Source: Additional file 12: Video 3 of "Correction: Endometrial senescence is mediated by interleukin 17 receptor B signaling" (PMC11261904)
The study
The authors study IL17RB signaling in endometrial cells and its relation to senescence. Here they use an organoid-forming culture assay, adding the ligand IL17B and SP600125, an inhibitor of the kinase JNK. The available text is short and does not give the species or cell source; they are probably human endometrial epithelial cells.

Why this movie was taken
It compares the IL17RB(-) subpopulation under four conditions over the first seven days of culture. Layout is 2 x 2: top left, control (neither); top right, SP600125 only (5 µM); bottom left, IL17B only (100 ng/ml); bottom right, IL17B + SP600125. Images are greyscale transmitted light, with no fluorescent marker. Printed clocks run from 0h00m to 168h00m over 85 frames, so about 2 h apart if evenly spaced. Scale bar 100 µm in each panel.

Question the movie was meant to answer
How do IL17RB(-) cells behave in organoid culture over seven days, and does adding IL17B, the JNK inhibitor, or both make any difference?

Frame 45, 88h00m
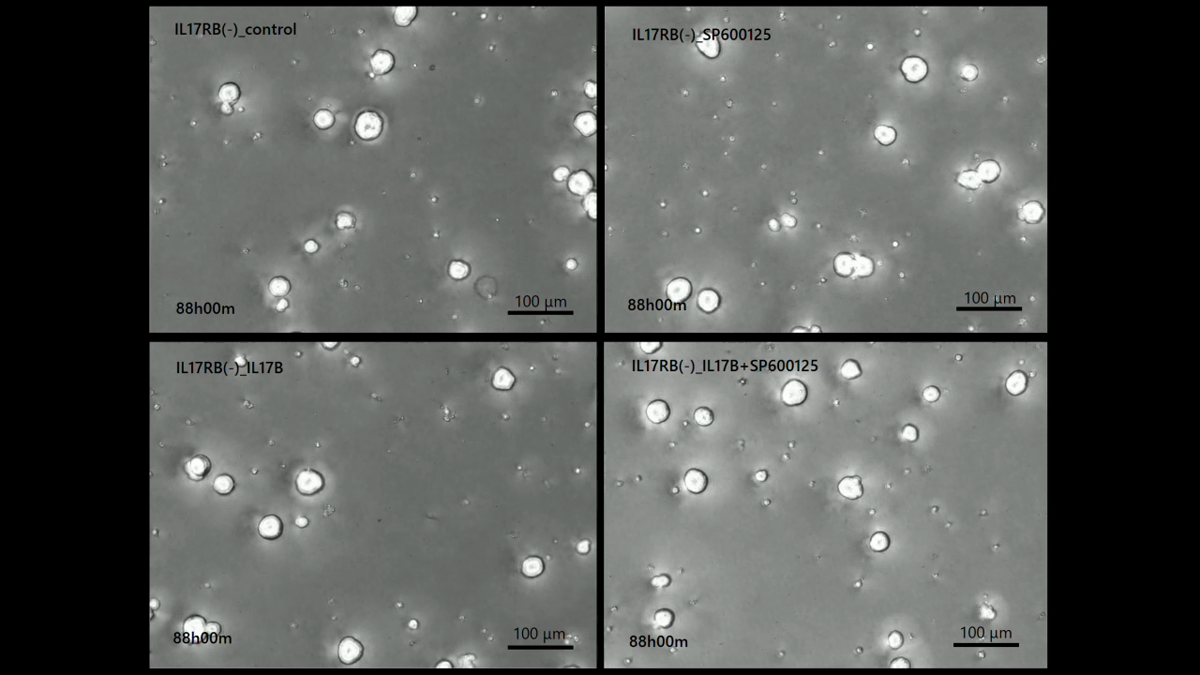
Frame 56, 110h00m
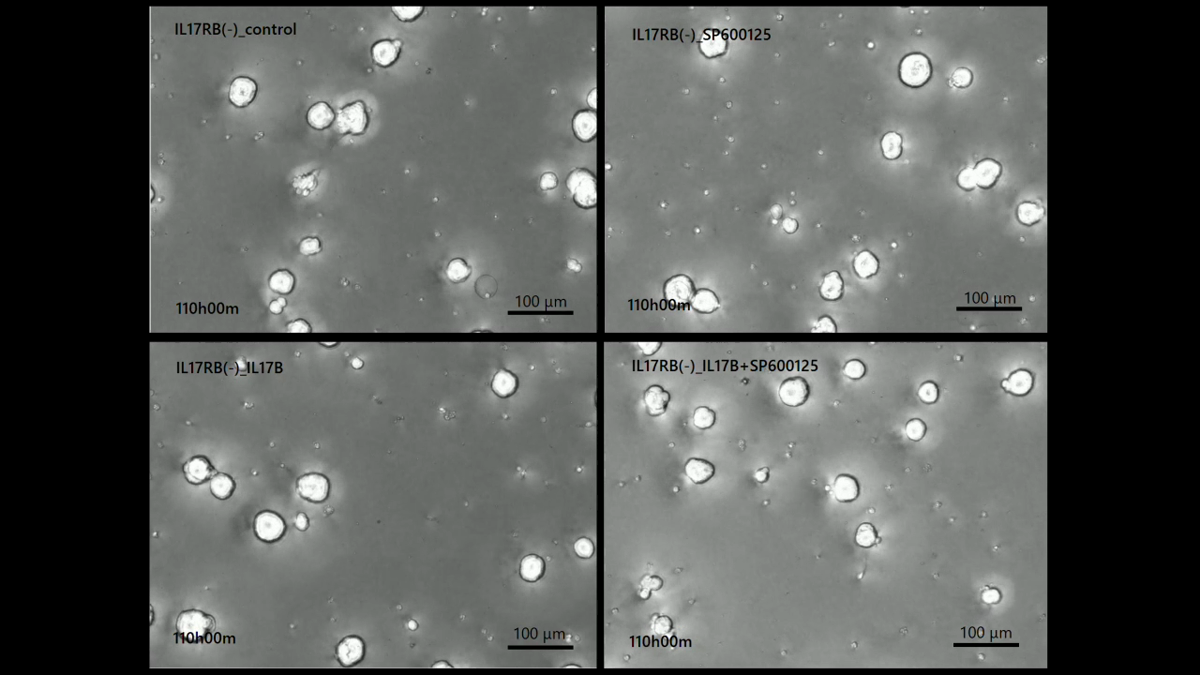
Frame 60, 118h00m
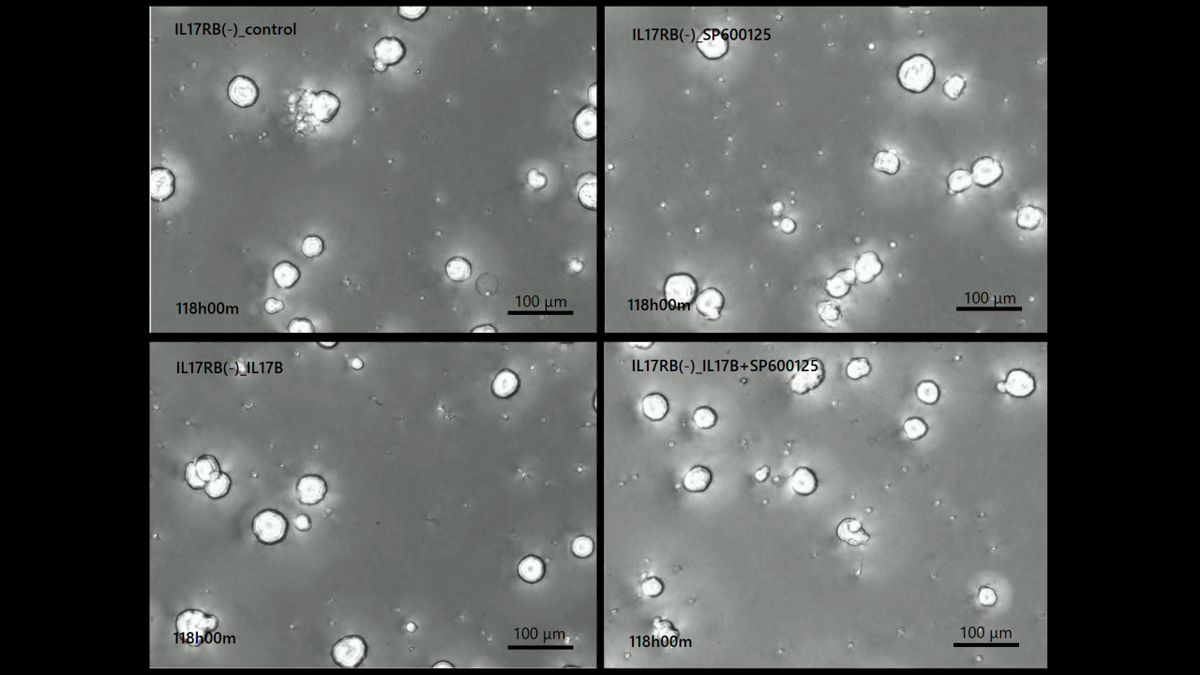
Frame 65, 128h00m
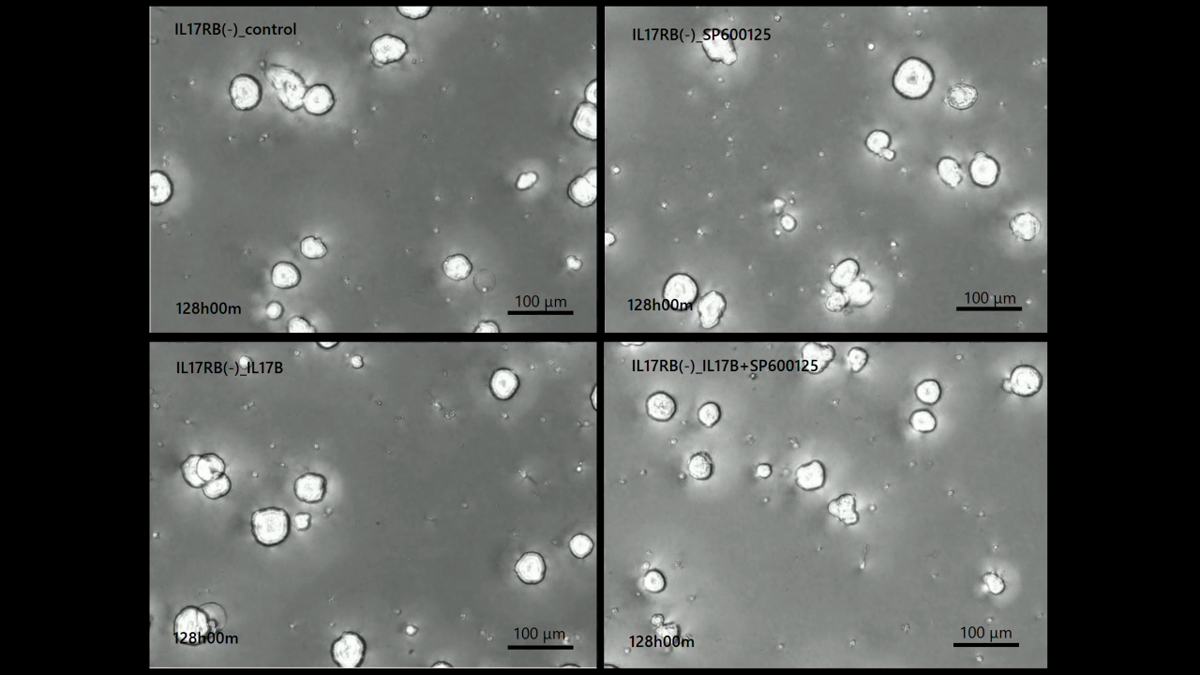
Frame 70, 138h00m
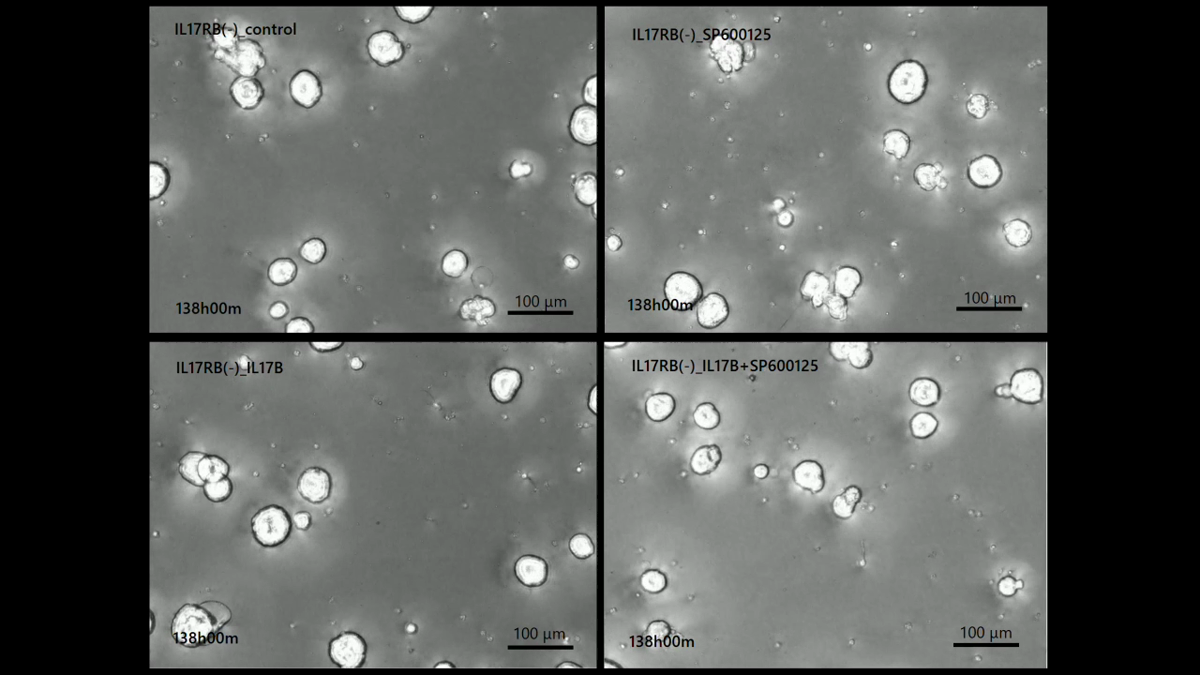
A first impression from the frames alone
A disintegrating-looking organoid regathers and crawls on as a living sheet. Seen: a knobbly body travels, becomes ragged, meets an angular neighbour by 112h and looks like a granular cloud at 118h. The cloud is a compact elongated mass by 128h, slides over a sphere by 134-138h and spreads beyond it. Inference: adhesion dropped reversibly and motility took over, a solid-to-fluid-like switch rather than death. Known: epithelial groups can change state when cadherin adhesion or cortical tension changes. The background does not predict it, and it occurs with neither drug nor ligand. It also means raggedness is a poor death score in such assays.

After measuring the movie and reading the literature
Moving cell clumps loosen and tighten again
In one event in an untreated culture of human uterine-lining cells, a small ragged clump reaches a larger lumpy organoid, a loose granular mass appears there, tightens within about 10 hours and moves past other organoids; whether the two truly merged, and whether all the cells were alive, cannot be told from the movie.

First, what could not be tested. There is no viability dye, nuclear marker, junction marker or depth, so life, merger and loosened adhesion remain inferences. This is one event in one field; one donor is marked for time-lapse in the table passage read.

The first reader described a single organoid disintegrating, regathering and crawling on. Most stages are visible, but at least two bodies are involved. A small clump, B, is followed from one bright spot at 0h and is knobbly by about 74-78h. It reaches a larger lobed body, A, beside a smooth sphere, C, at 112h. A granular cloud follows at 114-120h, tightens by 128-130h, passes another sphere at 132-138h, and spreads partly out of the field.

Area rejects only one version. At 110h A covered 1,134 px and B 439. The mass outside C was 975-1,384 px at 112-126h and 1,445 at 130h. That is too large for B alone, but fits A alone about as well as A plus B partly hidden by C. Merger is therefore likely, not shown. Contact need not mean fusion: C touched the mass for hours and separated, and so did a pair in the combined-drug panel.

The brighter, tighter appearance at 126-130h, and steady travel, favour living cells. Focus and field jumps do not explain it.

How general is it? By unblinded eye, 8 bodies became ragged: 2 in control, 5 in SP600125, none in IL17B and 1 in both. Seven looked tighter at least once later, but 4 were ragged at 168h and only 1 was clearly smooth. Measured cases agree: one SP600125 body went from form factor 0.95 to 0.78 and back to 0.98. The second control body recovered partly, 0.57 to 0.83. The combined-drug body recovered only briefly, 0.63 to 0.86 and back to 0.62. The outline measure also scored B as smooth at 108h when it looks ragged, so it misses internal granularity.

A narrow lesson remains: a ragged snapshot does not predict the next shape. Whether raggedness is a poor death score cannot be decided without a death marker. The solid-to-fluid mechanism is untested, and flattening on a surface could give the same look.

The passages of the source paper that I read do not discuss this; none of its figures or supplements could be opened. The nearest opened paper shows chick gut organoids migrating, reshaping and fusing in Matrigel; pancreatic clusters migrate at similar speeds, then round up. What is left is one endometrial example of a known kind of behaviour.

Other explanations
1. Flattening on the dish floor or gel edge, as a contributor: about 40%. For: dim, thin, granular when spread; the SP600125 body doubles then halves in area within about 24h, too quick for growth. PMC13482367 ties irregular shape to flattening at the gel boundary. No depth data. 
2. A alone loosened and B was lost or died against it: about 25%. For: cloud area at 118-122h equals A alone. Against: B is seen stretched onto A at 112h, with no separate remnant seen later. 
3. Partial death with survivors carrying debris: about 20%. For: granular texture; one SP600125 body keeps detached pieces to 168h; dim mass. Against: directed travel and re-brightening. 
4. A different body from another focal plane: about 5%. C hides part of the scene at 114-116h. 
5. Focus or image artefact: under 3%. 
6. Reversible loss of adhesion / solid-to-fluid switch, as proposed: about 10%; unmeasured. 
These overlap and do not sum to 100%.

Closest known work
Nearest opened: PMC6514079. Chick intestinal organoids in Matrigel: about 10% migrate at 10-20 um/h, moving ones reshape faster and are elongated, still ones spherical, and colliding ones fuse. Same: movement, irregular shape and collision without a drug. Differs: tissue and species; no granular stage that tightens again in the passages read. 
PMC7903752 (passages): pancreas and cholangiocarcinoma organoids; clusters migrate about 250 um at 10 um/h (max 23), then become spheres; fusion frequent. 
PMC13482367 (passages): APCmin organoids irregular, motile and flattened at the gel edge. 
PMC9885251, PMC10903482: openings only. 
Left as new: one endometrial event with a loose stage between contact and renewed travel; merger unproven.

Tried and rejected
Cloud is B alone: rejected on area. Cloud is A plus B, proved by area: withdrawn, since A alone fits too. First automatic tracks of B, D and the IL17B+SP600125 body merged with neighbours; D and the IL17B+SP600125 body, and B at 92-110h, were re-measured with seeded splitting. That showed D recovers only partly and the IL17B+SP600125 body only briefly, weaker than I first wrote. My earlier "smooth at 122h" for the SP600125 body was wrong (form factor 0.80); 120h is the smooth frame. B's peak speed (about 24 um/h at 110-112h) is a rough position reading while B stretches. A drug effect on raggedness (5 of 8 in SP600125) is not claimed: one field each, eye count.

